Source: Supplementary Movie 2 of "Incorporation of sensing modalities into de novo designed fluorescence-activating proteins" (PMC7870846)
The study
The authors engineer small, computationally designed β-barrel proteins (mFAPs) that bind DFHBI, a compound that is dark when free in solution and fluoresces when held in the protein's pocket. They make variants with different chromophore preferences and sensing functions, and test them in vitro and in cells.

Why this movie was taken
It tests one variant, mFAP2b, in living mammalian cells. A live COS-7 cell, transfected to express mFAP2b fused to a C-terminal sec61β sequence that targets it to the endoplasmic reticulum (ER), is labelled with 40 µM DFHBI in PBS. The single greyscale channel reports mFAP2b–DFHBI fluorescence. Imaging is widefield epifluorescence (60x water-immersion objective), so out-of-focus light is included. There is one panel, with no added stimulus described. Frames were taken every 5 s with 200 ms exposures, 25 frames in all, just over 2 min; no clock is printed. Scale bar 10 µm.

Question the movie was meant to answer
Where in a live cell does the fluorescence of the targeted, DFHBI-labelled protein appear, and how do its pattern and brightness behave during repeated imaging?

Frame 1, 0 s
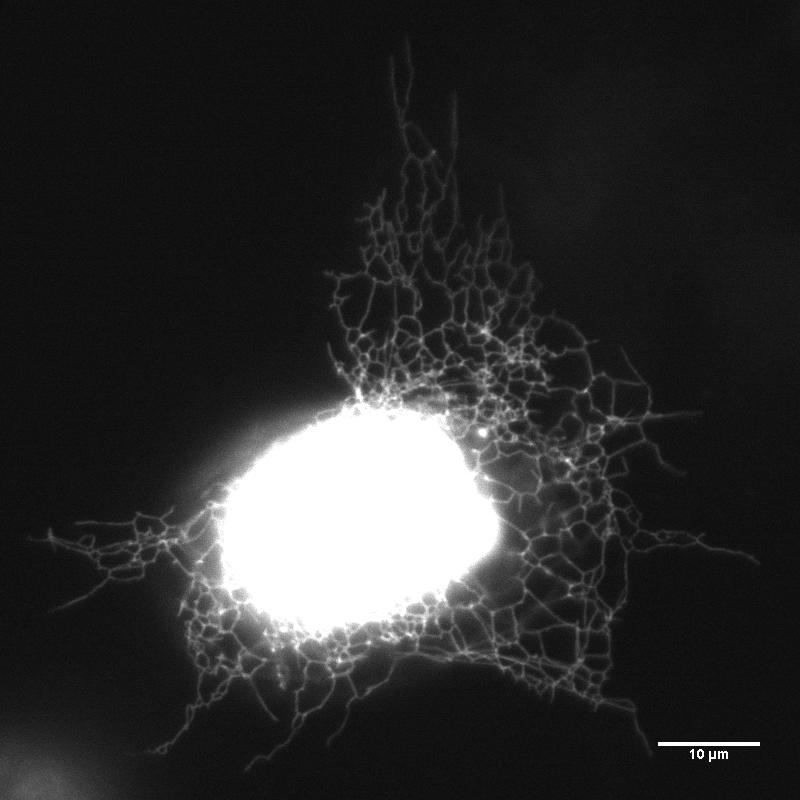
The COS-7 cell holds its ER as one spread, connected network, and mFAP2b is lighting up that membrane: thin tubules join at mostly three-way junctions into polygonal meshes, and single tubules run out into narrow extensions of the cell. The sec61β sequence normally acts as a tail anchor, inserted in the ER membrane after translation, which should leave the mFAP2b barrel facing the cytosol. DFHBI crosses membranes and fluoresces when the barrel holds it, so the dark surroundings fit free dye staying dim despite 40 µM in the bath.

In other work, reticulon-family proteins curve ER tubules, atlastins fuse them at junctions, and motors or growing microtubule ends pull them outward. Those activities probably keep this network remodelling, though one frame cannot show it.

The signal is strongest around the nucleus, where ER sheets and the nuclear envelope normally crowd into the thickest part of the cell. Saturation and out-of-focus light hide the structure there, so the thin periphery is the place to judge targeting and dynamics. The tubules look continuous rather than fragmented or swollen, so expression and labelling have not grossly disrupted them. A bright spot beside the perinuclear mass is unidentified. Repeated exposure will now test whether the signal lasts while the ER moves.

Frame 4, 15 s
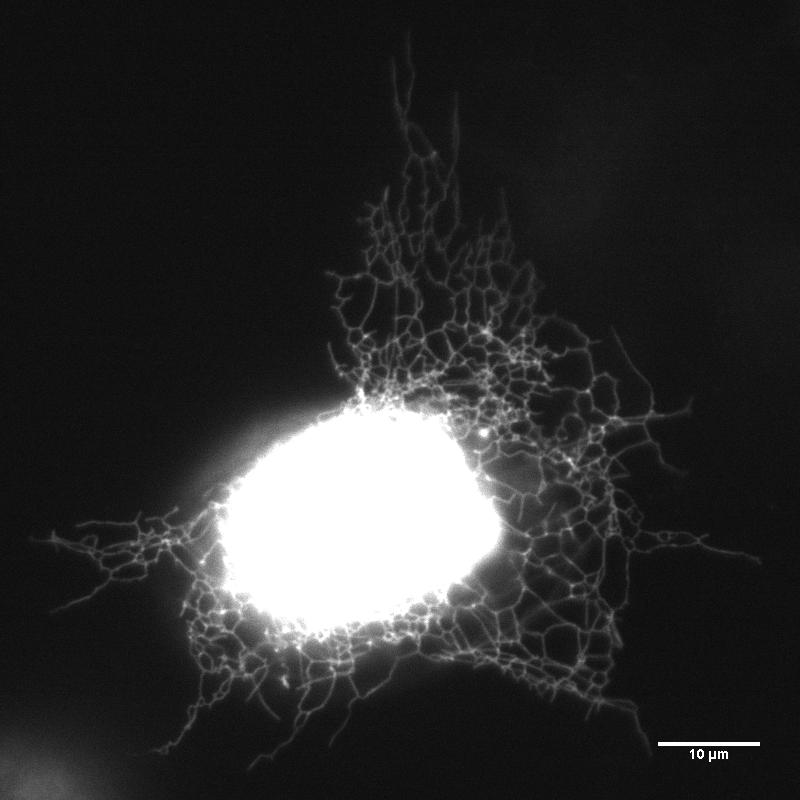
The peripheral ER is remodelling while most of its network holds its layout, so mFAP2b marks a membrane system that is still active. At the lateral edge of the cell, opposite the narrow branched process, one free-ended tubule lengthens outward by about 2 µm over 15 s. The 3 µm cross-link that tied it to the adjoining mesh lets go within 5 s, shows a free end, and is drawn back to a stub by 10 s, which fits a junction that released under membrane tension. The neighbouring tubule, reaching toward the cell margin, keeps its length but bends its tip aside and so loses about 1 µm of reach. Beneath the cell body the opposite happens: a new tubule, about 3 µm long at 5 s, crosses a mesh and reaches the far tubule by 10 s, dividing the mesh if the two fused. Short new spurs also appear along the lower lateral border.

The net extension at the lateral edge, near 0.15 µm/s, fits pulling by a growing microtubule tip or a motor that pauses, but microtubules are not labelled here.

Tubule brightness shows no obvious drop, so early exposures have not visibly bleached the complex. In principle, bath DFHBI could replace bleached dye. The perinuclear region remains saturated and cannot test this.

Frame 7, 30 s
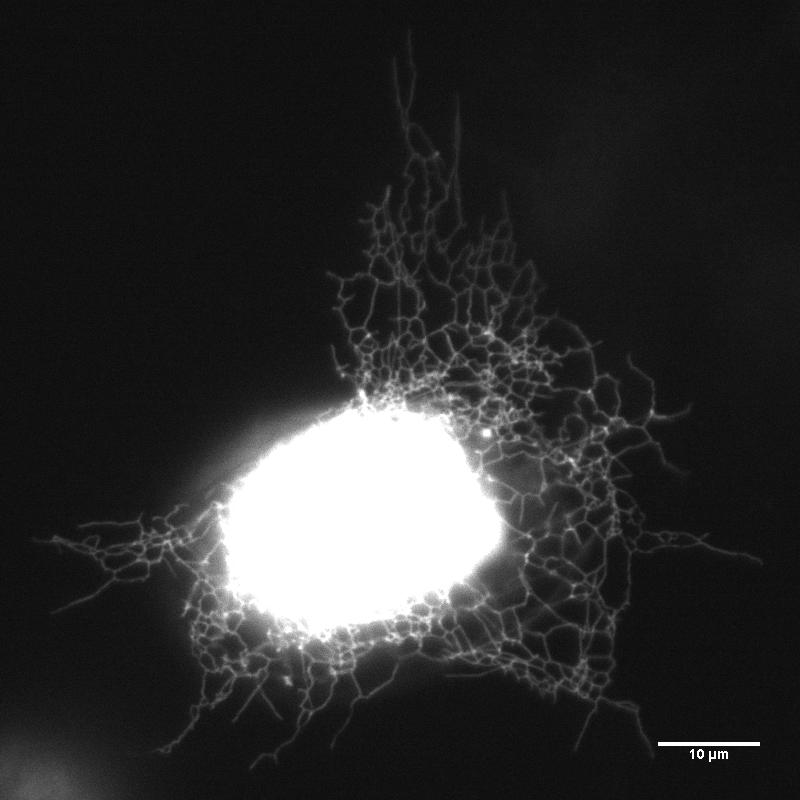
The ER is now both pushing out and retracting tubules around the edge of the cell, and some of these moves are faster than the earlier extension. A free-ended tubule at the lateral edge stays long until 25 s, then its tip falls back by about 3 µm within the next 5 s, while a nearby cross-link is lost or merges with its neighbour. Such an abrupt recoil fits a tip losing its anchor, so that membrane tension draws the tubule back. Beneath the cell body, the bridge that had crossed a mesh bows by 25 s and is gone by 30 s, so that contact was short-lived. Along the lower border, new free-ended tubules appear, and one short spur has lengthened by about 3 µm.

The fastest growth is beneath the network, where a spur about 2 µm long at 25 s reaches nearly 6 µm by 30 s. That is roughly 0.7 µm/s, within the broad range measured for growing ER tubules in COS-7 cells, about 1.1 ± 0.75 µm/s [PMC11494354]. Such a rate fits motor-driven sliding along an existing microtubule better than riding a growing tip, though peeling off the network could add to it.

Most meshes persist, and peripheral mFAP2b–DFHBI fluorescence still shows no obvious decline.

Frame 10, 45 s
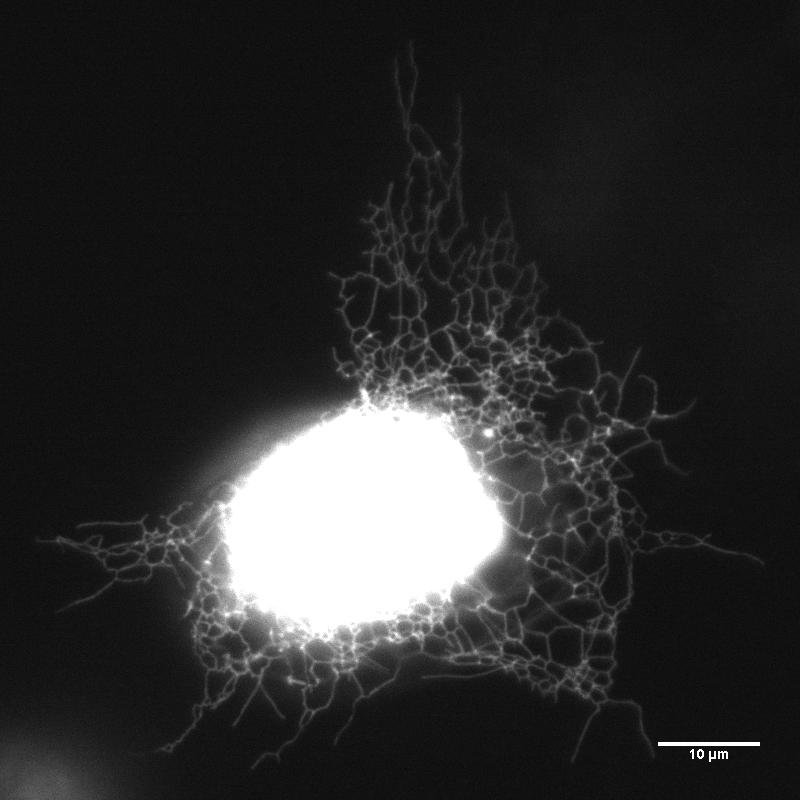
The peripheral ER keeps exchanging tubules for new connections, in short bursts and pauses. At the lateral edge, a short prong on a mesh, about 1.5 µm long at 40 s, becomes a straight free-ended tubule of almost 5 µm by 45 s. If it grew from its base, it moved at about 0.6 µm/s, again in the range of motor-driven sliding. Beside it, a tubule that pointed outward at 30 s has bent back into a hook near its neighbours, probably after its tip lost its anchor.

The free-ended tubule beneath the network first slips back by about half a micrometre, then lengthens by roughly 3 µm between 35 and 45 s. This suggests intermittent engagement with a microtubule. A second tubule runs parallel to it along the network edge at 40 s only, and by 45 s it has withdrawn or rejoined the mesh, so some probes last less than 10 s. Near the cell body, a short bright stub stretches sideways and by 40-45 s appears to reach the next tubule. That would be a new junction if the membranes fused, as atlastin does elsewhere, but overlap could look the same.

Most meshes keep their arrangement, and peripheral mFAP2b–DFHBI signal shows no clear loss after ten exposures.

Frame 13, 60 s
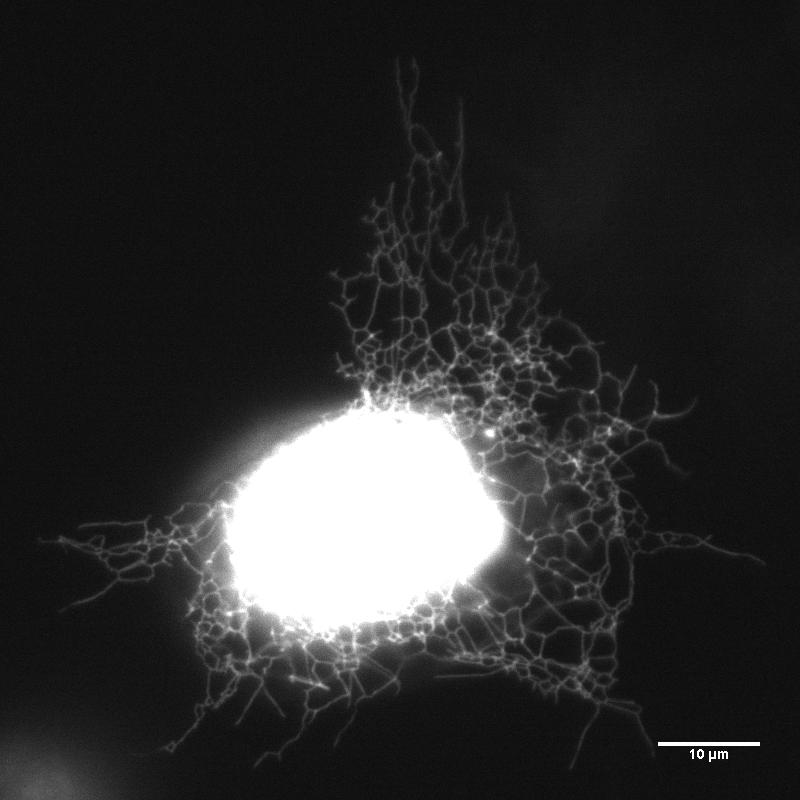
The ER now closes new meshes while some free-ended tubules pull back. Beneath the cell body, two nearly parallel tubules cross an open gap and reach the tubule on its far side, the first by 50 s and the second by 55 s, and both contacts remain at 60 s. A third tubule nearby lengthens by nearly 2 µm between 45 and 50 s and touches its neighbour by 55 s, with its tip reaching about 1 µm beyond. The neighbour's corner shifts toward that contact, which suggests attachment and not just crossing. Such persistence favours fused three-way junctions, for which atlastin is the usual catalyst, though overlap cannot be excluded. The bright stub seen earlier lengthens by about 2 µm, past the tubule it had reached, so that contact now looks more like a crossing. At the lower lateral corner, a second tubule appears beside an existing one, perhaps by growing along a shared microtubule.

The straight tubule at the lateral edge peaks near 5.5 µm at 50 s and then loses over 2 µm between 55 and 60 s. In the longest extension, one of the two paired tips withdraws by nearly 2 µm while the other holds, so release is local to single tubules. The free-ended tubule beneath the network shortens by about 1 µm. The slower withdrawals fit a shrinking microtubule tip or tension against a slipping anchor better than sudden release. Peripheral mFAP2b–DFHBI still shows no obvious loss.

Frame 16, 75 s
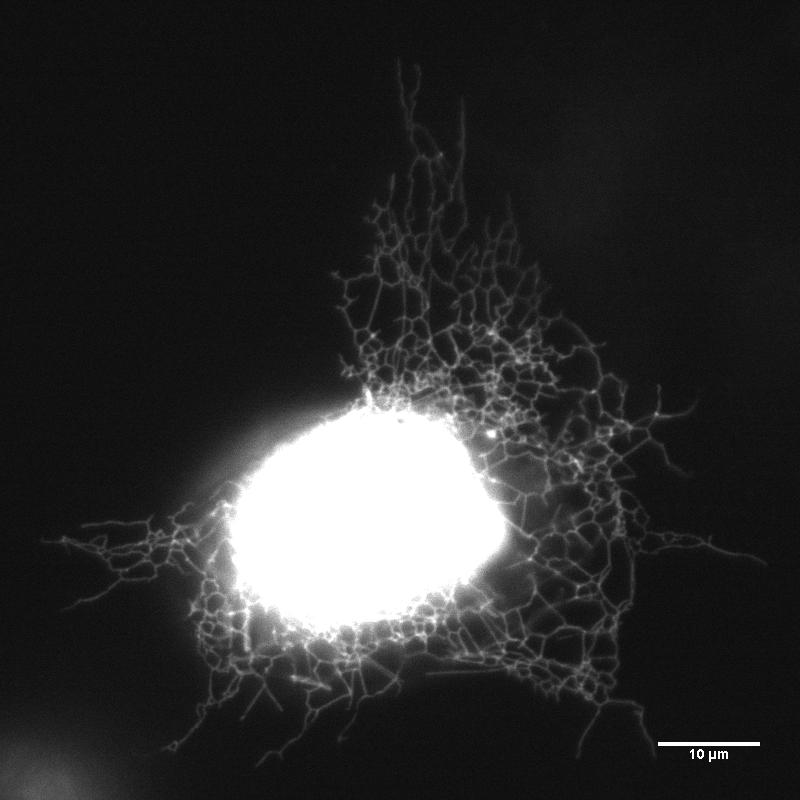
The ER is now losing or merging some tubules while others reconnect, so its free ends switch between growth and shrinkage. The free-ended tubule beneath the network, which had been withdrawing, barely moves until 70 s and then regains about 1 µm by 75 s. This supports on-and-off engagement with a microtubule over permanent loss of its anchor. At the lateral edge, the straight tubule first regrows by over half a micrometre, then collapses from about 3.5 µm to a short prong between 65 and 70 s. By 75 s the prong lies folded against the mesh it came from. Such a recoil of at least 0.6 µm/s fits a released tip drawn back by membrane tension. At the lower lateral corner, the paired tubules become one strand, either by zipping together or by loss of one, and the tubule below loses about 1.5 µm between 70 and 75 s.

Near the lower perinuclear ER, a thin tubule bordering an open gap turns into a thick, bright strand from about 65 s, and the thickening spreads outward along it by 75 s. Bundled tubules, or a second tubule growing along the first, could explain this; so could a narrow sheet or membrane coming into focus. Elsewhere, the withdrawing tip of the longest extension has slowed, losing only about half a micrometre more.

After 16 exposures, peripheral mFAP2b–DFHBI still outlines fine tubules without obvious loss.

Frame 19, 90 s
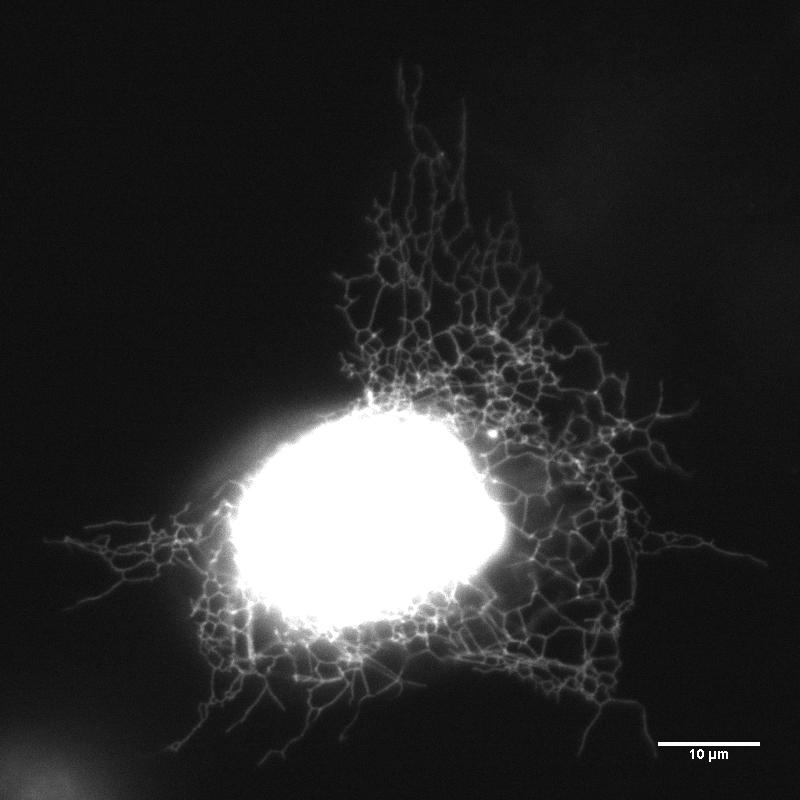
The ER loses its hold on one of its longest free tubules while other tips keep advancing. The tubule beneath the network, which had regained length by 75 s, still stretches about 8 µm at 80 s and is cut to under 5 µm by 85 s, with the remnant lying slack and wavy. It is about 3.5 µm long by 90 s. A loss of 3 µm within 5 s, at least 0.6 µm/s, is much faster than its earlier slow shortening and fits sudden release of its tip followed by tension-driven recoil. Its earlier recovery therefore reflected only a temporary hold.

At the lateral edge, a tubule that had been a single line splits at its base by 90 s into two strands enclosing a narrow loop, either because a second tubule grew beside it or because two tubules lying together came apart. Along the lower border, a new spur appears by 80 s and reaches nearly 3 µm, mostly early, and another free tubule beneath the cell body lengthens by about 2 µm. The bright stub swings by 90 s to touch the next tubule, a possible junction. The thick perinuclear strand persists and lengthens outward by nearly 1 µm, which argues against a fleeting focus change.

After 19 exposures, peripheral mFAP2b–DFHBI shows no obvious fading.

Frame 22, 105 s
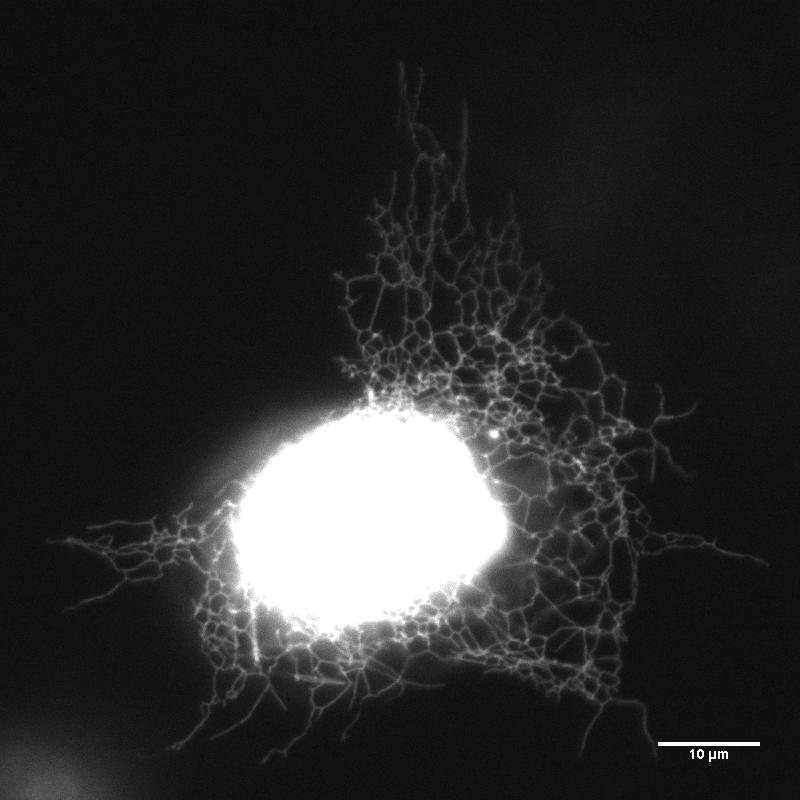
The peripheral ER is mostly holding its layout, while a few free tips still explore in bursts. The newer spur along the lower border jumps by about 2 µm between 95 and 100 s, then slips back by under 1 µm by 105 s. This second advance after a pause again suggests intermittent motor or microtubule engagement. Another free tubule beneath the cell body lengthens by nearly 2 µm. The slack remnant of the long tubule beneath the network keeps shrinking, by about 1 µm, as expected if its tip is no longer held.

At the lateral edge, the inner strand of the split pair stays beside its neighbour until 100 s, then swings free by 105 s as a straight branch 3-4 µm long, so its tip had probably been held next to the neighbour and then let go. In the longest extension, a tubule splays off one of the paired strands and its free end runs back toward the cell body by about 3 µm between 100 and 105 s. That direction would fit a minus-end motor such as dynein if the microtubules there point outward, but unzipping from the strand could look the same.

The thick perinuclear strand persists and becomes more distinct, which weakens a passing focus change but still cannot separate bundled tubules from a narrow sheet. The bright stub still overlaps the next tubule; lasting contact is compatible with a junction but does not prove fusion.

After 22 exposures, mFAP2b–DFHBI still resolves fine peripheral tubules, although signal retention alone cannot show whether bath DFHBI is replacing bleached dye.

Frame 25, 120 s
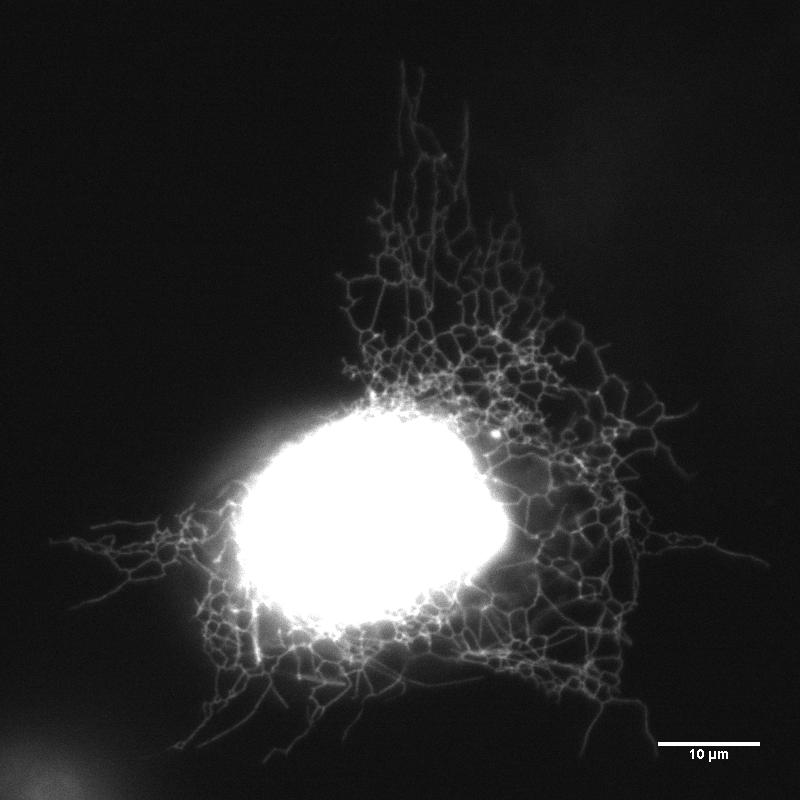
The ER is still sending out and withdrawing tubules at the end of the recording, so two minutes of repeated exposure have not visibly stopped its remodelling. The spur along the lower border, which had slipped back, extends by about 4 µm, mostly after 110 s. This third advance fits repeated re-engagement of its tip with a motor or growing microtubule. Another free tubule beneath the cell body gains about 1.5 µm. At the lateral edge, the straight branch seen at 105 s collapses to a short stub by 110 s, and the stub remains at its base; a loss of about 3 µm within 5 s again fits release and recoil. Nearby, a free-ended tubule sends out a new side branch by 120 s. In the longest extension, the tubule running back toward the cell body gains a further 2-3 µm, most of it by 110 s. The thick perinuclear strand persists, its nature still unresolved.

After 25 exposures, peripheral mFAP2b–DFHBI still outlines fine ER tubules against dim surroundings, which supports ER targeting. Compared with the start, tubule signal is lower by about a tenth in the broad extension and the narrow branched process and by about a twentieth at the lateral edge, with no clear net loss along the lower border. Mild bleaching would give this, but so would a slight focus change. Intrinsic photostability and dye replacement remain inseparable here, and the saturated cell body cannot report bleaching.

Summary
In this cell mFAP2b lights up a continuous ER of tubules and polygonal meshes, dense around the nucleus and thin at the periphery. Sec61β normally anchors the fusion in the ER membrane, and DFHBI fluoresces when held by the barrel. Over two minutes most of the network kept its layout while free tubules grew, paused and withdrew at its edges. A lateral tubule lengthened about 2 µm by 15 s, then fell back about 3 µm between 25 and 30 s. Other tubules grew at about 0.6-0.7 µm/s (25-30 s, 40-45 s), within the range reported for COS-7 ER [PMC11494354]. Two tubules beneath the cell body crossed a gap and met the far tubule by 50 and 55 s, and stayed joined. Three free tubules each lost about 3 µm within 5 s: a straight lateral one at 65-70 s, a long one under the network at 80-85 s, which left a slack remnant, and a lateral branch at 105-110 s. A border spur advanced in bursts until 120 s. Microtubule tips, motors, atlastin-type fusion and membrane tension probably drive these changes, but none was labelled.

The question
The movie answers this partly. Location in the periphery is clear: the signal follows a tubular network with three-way junctions in every frame from 0 to 120 s, with dim surroundings, as ER targeting predicts. No second ER marker is shown, and saturation hides distribution around the nucleus. The pattern is stable in layout yet locally dynamic; compare 30, 60, 90 and 120 s. Brightness falls only modestly through 25 exposures (about 5 s of light in total, if illumination matched exposure). Tubule signal above local background is down by about a tenth in the broad extension and narrow branched process, about a twentieth at the lateral edge, and not clearly at all along the lower border. The companion mFAP2a cell loses about 4-6% by the same measure. A slight focus change could produce losses this small, so this is an upper estimate of bleaching. It cannot separate a photostable complex from replacement by bath DFHBI; such renewal does slow apparent bleaching in another fluorogen-binding tag, Y-FAST [PMC5615068].

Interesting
1. Two tubules used roughly the same corridor beneath the network from opposite ends. One reached in from the lateral side (25-80 s) and then recoiled; the border spur later grew the other way along a similar line (120 s). They may share a microtubule, using opposite motors, or follow antiparallel ones. The geometry is fairly sure, the cause a guess. Co-imaging microtubules, with kinesin-1 or dynein inhibition, would test it.

2. Remodelling is uneven. Large meshes in the broad extension persist throughout, while the lower border and lateral edge change often. Meanwhile the narrow branched process, tips included, is drawn about 0.6 µm toward the cell body relative to the rest of the network. Local microtubule stability or adhesion contacts might explain these differences. I am moderately sure. Mapping turnover against acetylated tubulin and focal adhesions would test it.

3. A thick bright strand near the lower perinuclear ER forms along an existing tubule from about 65 s and lengthens by nearly 2 µm by 120 s. It could be bundled tubules or a narrow sheet. Overexpressed sec61β with a small tag, but not with RFP, bundles ER with microtubules in COS-7 cells [PMC6019657]; mFAP2b is a small barrel, so local bundling is possible, although most of this network is plainly not bundled. The strand's persistence is clear, its identity is not. Confocal stacks or super-resolution, with microtubule, reticulon and CLIMP-63 markers, would distinguish the options.

